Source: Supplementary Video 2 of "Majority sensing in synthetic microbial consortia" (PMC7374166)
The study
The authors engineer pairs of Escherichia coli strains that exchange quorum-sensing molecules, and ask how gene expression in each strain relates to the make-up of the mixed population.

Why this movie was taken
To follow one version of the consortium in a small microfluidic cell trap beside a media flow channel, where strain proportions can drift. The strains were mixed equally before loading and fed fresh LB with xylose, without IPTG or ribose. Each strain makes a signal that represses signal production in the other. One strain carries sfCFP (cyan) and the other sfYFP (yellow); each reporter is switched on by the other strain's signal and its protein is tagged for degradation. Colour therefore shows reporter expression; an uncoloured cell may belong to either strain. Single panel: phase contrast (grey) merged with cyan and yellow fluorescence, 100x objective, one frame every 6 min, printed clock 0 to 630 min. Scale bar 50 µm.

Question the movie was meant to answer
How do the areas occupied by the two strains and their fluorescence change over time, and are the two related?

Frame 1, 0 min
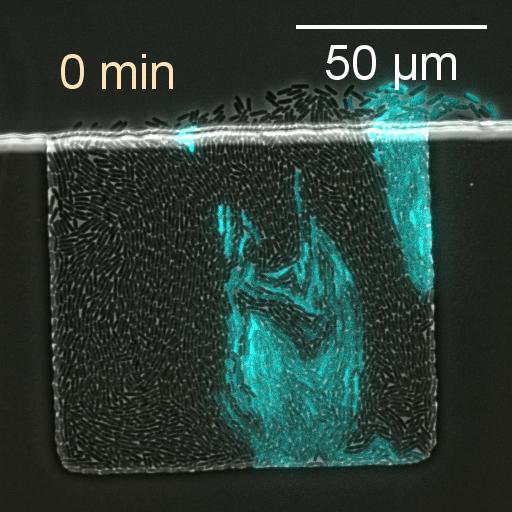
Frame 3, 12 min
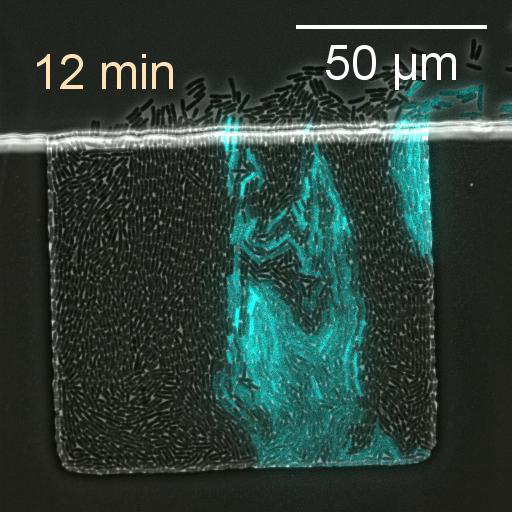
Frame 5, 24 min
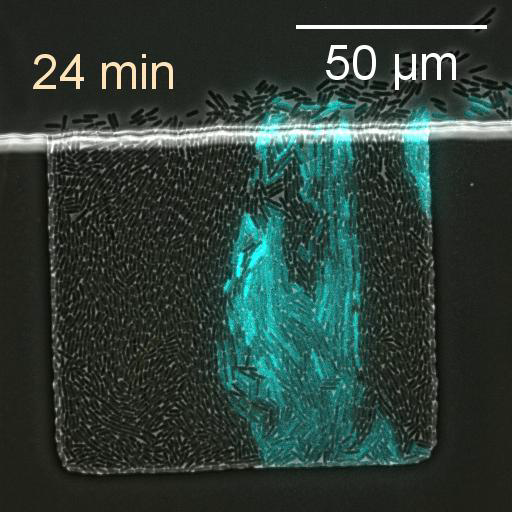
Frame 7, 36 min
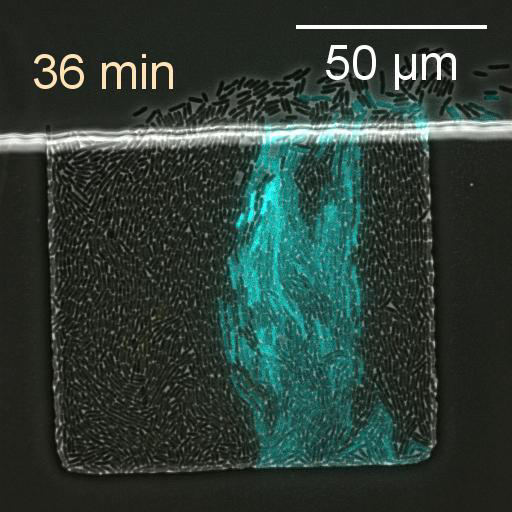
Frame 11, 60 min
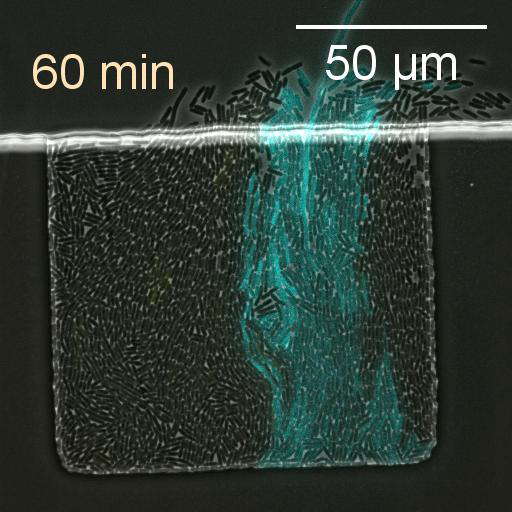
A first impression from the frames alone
The two-strain toggle reverses within one trap as composition reverses, and the minority strain's reporter ends up on. Seen: sfCFP is lit while its strain probably holds a quarter to a third of the area. It goes mostly dark as that strain expands. sfYFP rises clearly only from about 342 min, after the sfYFP strain has become the minority, and stays on in every visible remnant to 630 min. Inference: the consortium reads strain proportion through collective signal dose, so the majority represses the minority's signalling and lights its reporter. No inducer change is described during the run, so composition is the likely driver. sfCFP had already dropped strongly by 132 min at a similar share, so causation is only partly supported.

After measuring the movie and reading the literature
Minority strain lights up; early dimming is unexplained
As the cyan bacteria take over this one trap, their glow fades and the shrinking yellow strain lights up, as the authors report, but about half of the cyan fading comes in the first 90 minutes, before cyan is clearly the majority, so strain ratio has not been shown to cause all of it.

What is missing comes first: no trap here has a fixed ratio, strain markers, a signal measurement or a xylose-free control, so cause is untested.

Each reporter in this circuit is switched on by the other strain's signal, so a strain should glow when outnumbered. The first reader saw that, and the pixels agree. Cyan is lit while covering about 0.3-0.4 of the trap, is gone by about 420 min, and yellow comes on from about 340-370 min with cyan at about 0.75-0.8. This is the headline of Fig. 6b and of the movie's caption. It is ordinary as a discovery.

The causal reading is only partly supported. Cyan fades in two steps. The first halves lit signal between 36 and 84 min while lit area goes from 0.38 to 0.31; the paper's curve has the same shape. Lit area shrinks as cells dim, so true share is uncertain: tint gives 0.42-0.46 at 60-200 min, still below half. In V6-V8, 3 of 3, cyan is lit at frame 1 over about 0.7-0.9 of the trap and halves in 30-48 min. Only 1 of 4 minority-wins traps has composition crossing, and 0 of 4 go back.

In 2 of 2 majority-wins traps cyan and yellow rise at first, and Supplementary Fig. 9 agrees, which argues against bleaching. A start-up loss of signal would fit both: loading is without xylose, trap medium has xylose to induce a lactonase. Against it: up to 2 h acclimation before imaging; a twofold spread in timing; a 36 min hold in the main trap; a plateau at half there but near zero in V6-V8; and in V6 cells far from yellow dim first. Memory of 1:1 loading is a live rival.

The later step looks composition-linked. Cyan dims as its territory grows from 0.43 to 0.79, and yellow onset is latest in the one trap where cyan began as minority. In 2 of 2 traps profiled, light follows nearness to yellow cells, halving over about 20-28 µm and later 8-12 µm in the main trap. Distance-dependent signalling is known (PMC7228966; PMC8055654).

Verdict: observation confirmed and already published; interpretation partly supported from one crossing trap. Test: image from loading, with and without xylose, with strain markers at fixed ratios, and drive the ratio both ways.

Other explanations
1. Composition alone (first reader; paper's text): explains the late phase, yellow order and the different plateaus. Against: cyan halves in the main trap before cyan is clearly the majority, and is lit while covering about 0.7-0.9 of V6-V8. About 20%; not excluded, because share in step 1 rests on brightness.
2. Composition with memory: traps loaded 1:1 carry an earlier cyan-on state and catch up. Fits V6-V8 (3 of 4); fits the main trap less well. About 25% for the early phase.
3. Clock only: 4 of 4 go cyan to yellow, 0 of 4 return. Against: yellow onset spans about 45-370 min. About 10%.
4. Bleaching, focus or display scaling: against, steady background, rising cyan in 2 of 2 majority-wins traps, border gradient. Display settings per movie unknown, V1 partly saturated. About 5%.
5. Loss or mutation of the cyan reporter: against, smooth dimming with distance, cyan cells inside yellow patches still lit. About 3%.

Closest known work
PMC7374166 (opened, the source): same movie, finding and interpretation. What is left: that the early fall precedes takeover, and the border gradient, neither discussed in the passages read.
PMC7228966 (opened, passages), nearest other: E. coli sender/receiver and a C4/C14 oscillator in microfluidics, receiver output falling with distance; differs in separated chambers, not touching strains.
PMC8055654 (opened, passages): absorbed signals let cells read composition within a few microns, other systems reach millimetres; differs in signal type.
PMC8489724 (opened, passages): model of strain ejection and a spatial two-strain oscillator in traps; cites the source.
Alnahhas 2019 and Kim 2019: not opened, seen only as references, so they may already cover the local range.

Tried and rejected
Tint outline at all times: usable about 60-420 min only; inflates cyan to 0.69 at frame 1 and falsely shrinks it after 420 min. Distance-transform depth profiles broken by mask holes; replaced by row profiles. First V1 pass used a wrong background (-88), redone. V1 has 8% of pixels saturated at frame 1. V7 has a raised cyan background, so 0.9 is approximate (0.77-0.94). The brightest-30% measure mixes brightness with lit area. Not done, no calls left: V7/V8 border profiles, V4/V5, cell tracking to separate dilution from switch-off. Seven searches found no separate report of the early fall.

